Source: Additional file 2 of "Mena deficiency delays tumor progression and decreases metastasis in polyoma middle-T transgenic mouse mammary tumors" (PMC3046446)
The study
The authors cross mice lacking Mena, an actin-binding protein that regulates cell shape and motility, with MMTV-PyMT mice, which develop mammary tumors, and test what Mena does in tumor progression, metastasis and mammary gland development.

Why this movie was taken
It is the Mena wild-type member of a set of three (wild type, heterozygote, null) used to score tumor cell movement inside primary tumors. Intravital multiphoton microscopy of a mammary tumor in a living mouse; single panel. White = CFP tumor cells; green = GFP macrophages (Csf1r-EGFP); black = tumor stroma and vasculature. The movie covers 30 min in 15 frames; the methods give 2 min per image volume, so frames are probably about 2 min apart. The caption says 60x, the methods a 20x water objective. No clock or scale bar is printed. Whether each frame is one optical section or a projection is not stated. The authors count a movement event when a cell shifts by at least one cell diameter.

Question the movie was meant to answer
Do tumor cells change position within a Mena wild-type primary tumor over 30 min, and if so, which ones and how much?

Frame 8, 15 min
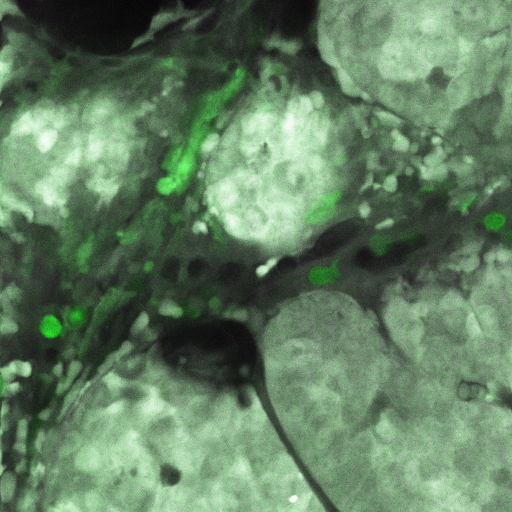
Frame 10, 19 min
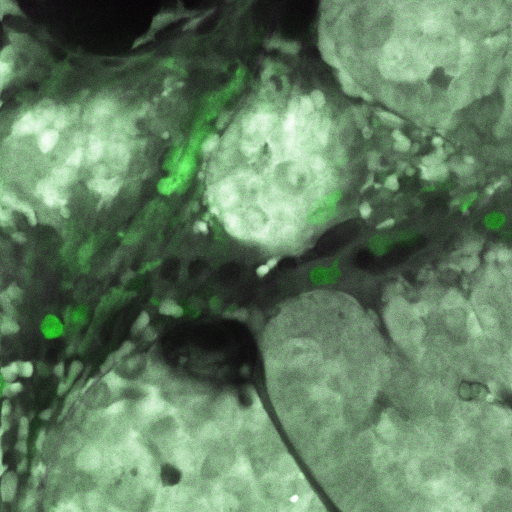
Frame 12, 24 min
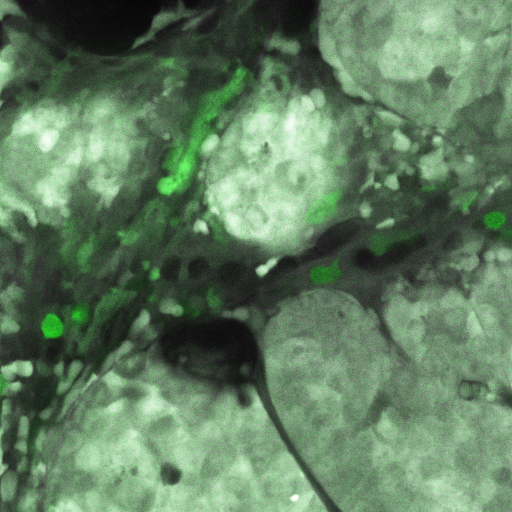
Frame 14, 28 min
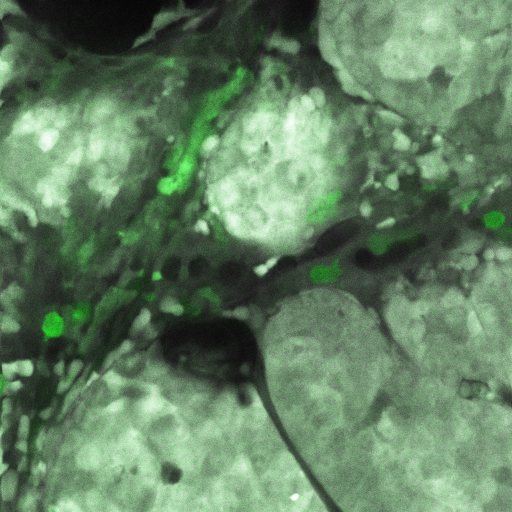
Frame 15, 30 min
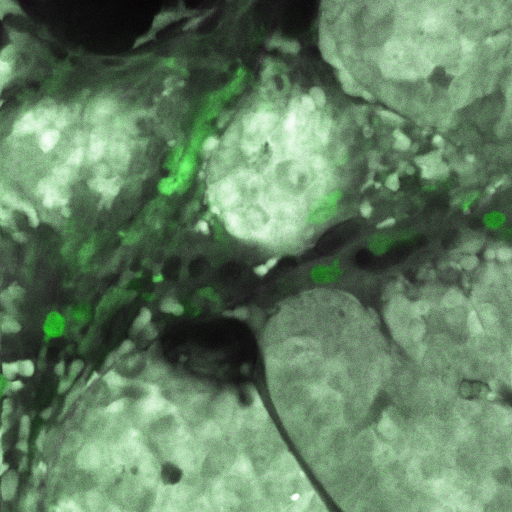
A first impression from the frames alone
Small GFP-positive body spreads, splits into two profiles, then ends as one bright compact body displaced toward the cavities. Seen: no distinct body at 13 min; compact at 15, irregular and pointed at 17, a spindle at 19, two profiles at 21-24, one bright compact body at 26-30. The final body lies roughly two of its own widths below and beside the first, on the side of the original spindle nearest the cavities, while the cavities stay in place. So this is more than reshaping on the spot: signal seems to leave the upper position and collect at the lower one. Inference: a small leukocyte may extend, squeeze past an obstacle as two lobes joined outside the plane, and pull in its rear. Csf1r-EGFP is not exclusive to mature macrophages, so a monocyte arriving near a vessel is possible. The cavities have not been shown to be vessels. Two cells crossing the plane remains the main rival.

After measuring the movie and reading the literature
Small green body moves through tumor stroma
In a live mouse mammary tumor, one small green-labelled body appears, stretches, shows as two pieces and is then dominated by one bright round body nearby, but the movie cannot tell whether this is one immune cell or two, and the tissue beside it shifts at the same time.

The deciding tests, depth stacks and cell or vessel markers, cannot be run on this movie. The one prediction that could be tested, transfer of green signal from the upper to the lower position, came out against simple in-plane transfer. This report therefore confirms most of what was seen and leaves the cause open. It concerns one event.

The green sequence is real. The site is empty until frame 8. A compact body then appears, becomes irregular, stretches into a spindle by frame 10, gives two profiles in frames 11-12 and is dominated by one bright body in frames 13-15. Signal is far above noise and remaining drift is about one pixel. The bright body ends 1.1 to 1.75 body widths from the first, depending on how its edge is drawn.

Three measurements speak against the first reader's account. From frame 10 to 11 the lower side gains about 5,400-5,800 units while the upper side loses about 2,900-3,200, and from frame 12 to 13 both fall; this held in nine of nine baseline and threshold settings. A faint profile remains at upper left in frames 13-15 and moves away from the bright body. Just left of the body a white profile fades and a dark hole opens between frames 9 and 10, and that stroma steadily loses correlation while a tumor nest does not. That comes close to the reader's own refutation criterion.

Against pure focus drift, the adjacent cavities change little through frame 11, and the body jumps, freezes for one interval while a neighbour moves, then jumps again.

I first thought a shared unusual colour linked the pieces. A check of all segmented objects showed that this colour is common, 8 of 24 in frame 8, and not constant in the body, so I withdrew it. The gap between the profiles holds weak signal that blur could explain.

One motile cell changing shape and depth is my leading reading at about 48%, two cells about 35%, local tissue movement about 13%. Csf1r reporters also mark monocytes and neutrophils, so cell type is open. Squeezing and vessel arrival are untested. The full sequence was seen in 0 of 2 sibling movies, with loosely similar reshaping in one.

The source paper scores tumor cells; its Fig 3C outlines nothing here, and Fig 7 counts fixed macrophages. This is probably ordinary immune-cell motility, undescribed but of low novelty.

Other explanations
1) Two separate small GFP cells crossing the plane (about 35%). For: lower site empty through f10 (disc sum -160) then 5478 at f11; sums not conserved in any of nine settings; residual profile moves away; other small green bodies lie nearby. Against: matched timing only.

2) Mostly local tissue movement through focus past static bodies (about 13%). For: hole and white profile change at f9-10; left-stroma correlation falls to 0.79, close to the reader's own refutation. Against: adjacent cavity area correlates 0.98 with f8 through f11; nests steady; stepwise change.

3) A cell leaving a fragment behind (about 4%). For: two profiles diverge. Against: no depth or nuclear label; the small profile lies at a stroma edge and its colour ratio changes (0.35, 0.44, 0.59).

4) Noise or a repeated frame: excluded.

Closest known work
Nearest opened: PMC5834790 (by passage), Csf1r-mApple mouse. Blood monocytes and neutrophils are reporter-positive, matching what it cites for Csf1r-EGFP. Same: the reporter logic, so the body need not be a macrophage. Different: another reporter; no two-profile cell in a mammary tumor in the passages read.
PMC13419584 (by passage), preprint on deforming neutrophils and motile anuclear cytoplasts in inflamed lung. Same: strong shape change in vivo. Different: neutrophils, lung capillaries, nuclear dye, motion correction.
PMC3046446 (source, by passage): same movie, tumor cells scored only.
PMC4250128 and PMC2562195 (recalled leads on tumor myeloid imaging) could not be opened.
Left as new: only one undescribed event in this movie, cause unresolved.

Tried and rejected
Shared 'unusual colour' as evidence of one cell: withdrawn. With local-ring background, 8 of 24 segmented objects in f8, 8 of 22 in f12 and 6 of 23 in f15 have a CFP/GFP ratio of 0.3-0.5, including the largest green structure (0.43); the body itself reads 0.33, then 0.53 and 0.51, so the ratio is neither rare nor constant. Segmented objects include tumor cells.
Displacement 'only one width': withdrawn, threshold-dependent.
Signal conservation: failed in nine of nine settings, but a section need not conserve signal, so two cells are not proved.
Bridge between profiles: inconclusive.
Duplicate f11/f12: rejected. Rigid drift as cause: rejected.
Cavities as vessels: untestable.

